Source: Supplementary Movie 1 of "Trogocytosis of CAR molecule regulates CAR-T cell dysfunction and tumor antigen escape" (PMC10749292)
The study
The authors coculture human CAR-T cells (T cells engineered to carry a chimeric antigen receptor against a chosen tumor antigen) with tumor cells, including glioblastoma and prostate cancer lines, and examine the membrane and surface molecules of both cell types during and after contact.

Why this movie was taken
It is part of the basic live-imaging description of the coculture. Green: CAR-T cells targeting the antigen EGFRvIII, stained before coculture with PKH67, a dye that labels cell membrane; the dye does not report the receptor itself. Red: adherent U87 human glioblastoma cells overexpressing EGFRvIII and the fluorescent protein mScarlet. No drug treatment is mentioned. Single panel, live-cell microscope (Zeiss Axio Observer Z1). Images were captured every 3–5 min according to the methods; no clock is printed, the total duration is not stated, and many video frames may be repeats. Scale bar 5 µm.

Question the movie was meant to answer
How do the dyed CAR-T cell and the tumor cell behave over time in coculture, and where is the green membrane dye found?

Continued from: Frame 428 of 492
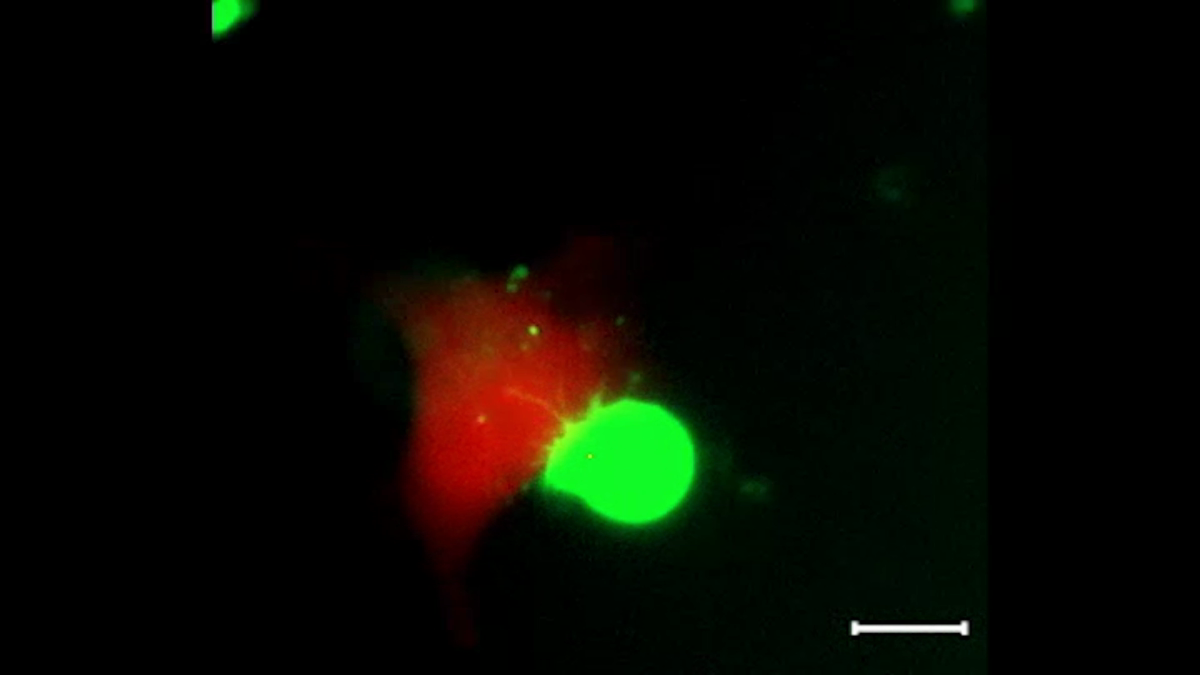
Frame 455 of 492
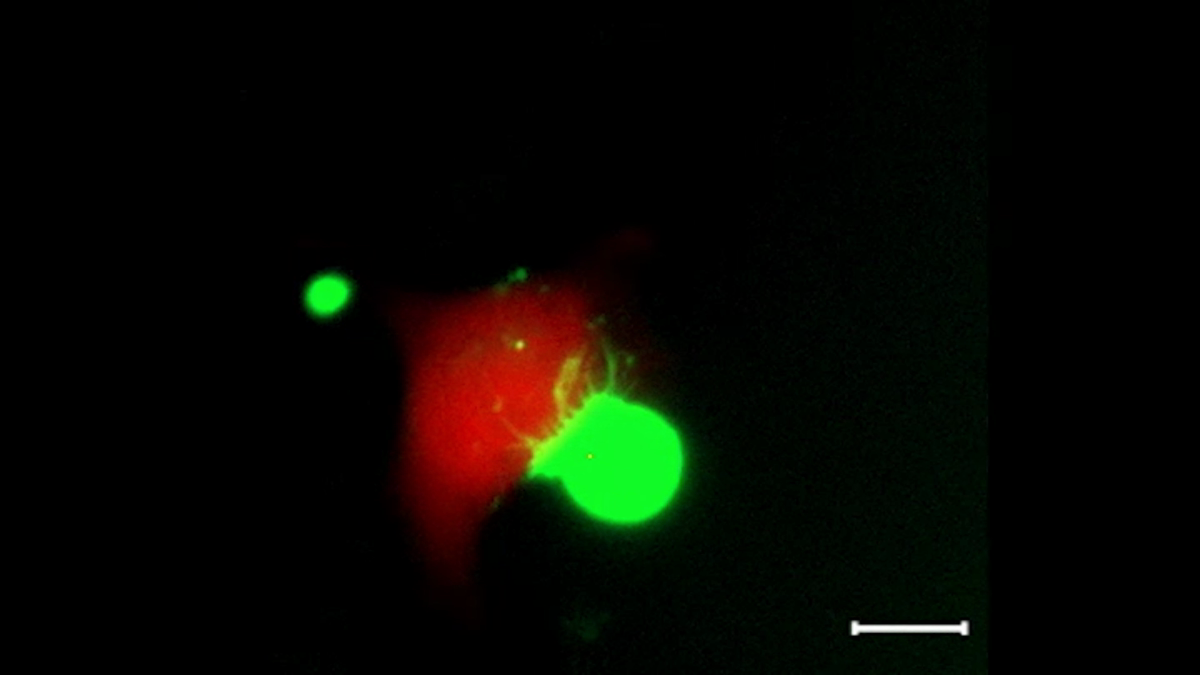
The CAR-T cell is again swapping single probes for a broader foothold, now reaching back toward the tumor shoulder. In what look like two acquisition steps, it lost the 3 µm filament and raised a tuft on its shoulder side; the tuft then widened into a looped, PKH67-labelled ribbon about 2–3 µm long, beside a curved strand ending near the older shed dots. Actin-driven ruffling would explain the ribbon, though membrane pulled along adherent strands is possible. It remains attached, so it is not transfer.

The compact shoulder fragment moves about 1 µm farther inward while its margin cluster stays, strengthening the uptake reading, although surface flow is not excluded. The original dot apparently shifts about 1 µm and dims near a filament tip.

The U87 cell thins its upper lamella and shortens its tail, yet retains mScarlet without lysis. The haze over its far process has gone, supporting out-of-focus material. A PKH67-positive object near that process is only about 2 µm wide, so it is probably debris or a large cell fragment.

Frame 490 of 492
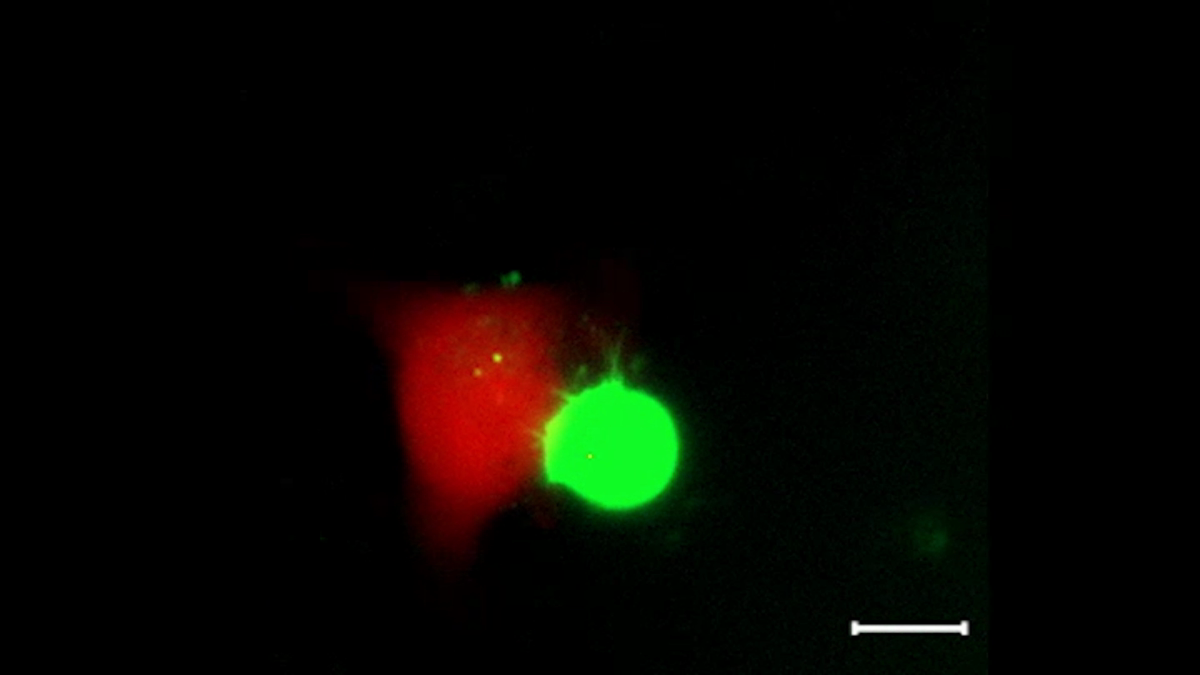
The CAR-T cell makes one more push over the tumor body and then lets most of it go, ending nearly spherical but still touching along less than 5 µm. In what look like four acquisition steps, the ribbon gave way to a thick foot with filaments reaching about 3 µm over the target. The foot then shrank to a knob with a dim centre and vanished, leaving short spikes. Actin-driven spreading followed by cortical contraction would explain this. The contact never visibly settles, though shape cannot exclude signalling or killing.

The withdrawn foot left little obvious PKH67, but earlier fragments persist. The dimmer dot closed from about 3 to 1 µm from the bright one, over the thick tumor body and within the persisting mottled PKH67 haze. This favours uptake and endosomal gathering, though surface flow remains possible. The margin cluster stays behind.

The U87 cell draws back about 1 µm from the T cell, lengthens its far process by roughly 2 µm and shortens its tail. Its mScarlet has faded gradually without a sudden loss, which fits bleaching, and it does not bleb. PKH67-labelled T-cell membrane has probably transferred to a tumor cell that shows no lysis here.

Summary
The CAR-T cell recognises EGFRvIII directly through its receptor, but PKH67 reports only where its membrane lipid goes. With no clock, frame numbers give the timing; about 50 apparent acquisition steps at 3–5 min suggest very roughly 2.5–4.5 h. The T cell starts apart from the glioblastoma cell (frame 1), crawls over and makes contact by about frame 32, and forms a flattened dome by frame 115. It then repeatedly extends and withdraws sheets, feet and filament fans, probably through actin assembly and actomyosin contraction, and never visibly settles. A PKH67-positive dot may separate from it as early as frame 182 and clearly stands alone by 201–215; more fragments follow by 338–355 and persist to 490. From about frame 255, and clearly from 291, a mottled PKH67 haze also covers the tumor body beside the probable nucleus. The contact narrows from nearly 9 to under 5 µm, and the T cell ends nearly spherical but still touching. The tumor cell contracts around frame 235, re-spreads by 255, and keeps remodelling. Its summed mScarlet falls to very roughly half, gradually and without blebbing; bleaching would explain this, whereas lysis should empty it abruptly. So no lysis is seen; sublethal damage or later killing remains possible.

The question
The movie answers partly. It clearly shows the CAR-T cell approaching, engaging and repeatedly re-gripping a tumor cell that stays motile and intact (frames 1, 51, 115, 235, 490). Most PKH67 remains on the T cell. Mixed signal at the contact in frame 115 is mainly overlap, but separate dots over the tumor cell at 235, 355 and 490, absent at the start, make transfer of T-cell membrane likely. The haze supports wider spread of dye into the tumor cell: it is patterned, dim over the brightest mScarlet and stronger than outside the cell at equal distance. It is weaker evidence than the dots, because light around the T cell and in the medium rises in the same period. Widefield-like images cannot show whether dye is on or inside the tumor cell. The dye cannot show whether CAR moved with it; PKH67 can also bind proteins and reach recipient cells without vesicles (PMC5699187), and drifting debris is not fully excluded. Only one cell pair is seen, without a control. Distances use the printed bar, which makes this T cell small, so absolute sizes may be underestimated.

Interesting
First, fragments often appear where filaments or feet withdraw (frames 188–215, 308–338, 375–400). Adherent filaments may tear or pinch off; moderately sure. Other T cells leave microvillus-derived particles on antigen-presenting surfaces, more when moving than when in a stable synapse (PMC6128830), which suits this restless cell. Faster confocal imaging with a membrane-targeted protein and labelled CAR, comparing EGFRvIII-negative targets and brief actin inhibition, would test the mechanism and antigen dependence.

Second, some fragments shift inward and two approach each other over the tumor body, within the haze, while a cluster stays at the margin (428–490). This could be endocytosis with endosomal gathering, or retrograde surface flow; uptake is only a reasonable guess. In cytotoxic T cells, receptor-bearing ectosomes are taken up by targets in clathrin-decorated structures (PMC7614748). Endosome markers, z-stacks and quenching of surface dye would separate the two.

Third, the tumor cell recovers from contraction and survives prolonged, restless contact to the end. Killing may be delayed, sublethal or absent, and the contact may not be a stable synapse; CAR-T cells on antigen-coated bilayers also keep microvilli-like protrusions and only partly mature synapses (PMC13440243). Lysis is confidently unseen, its reason unknown. Calcium, granule and caspase reporters over longer imaging, with T cells lacking the CAR as controls, would test this.

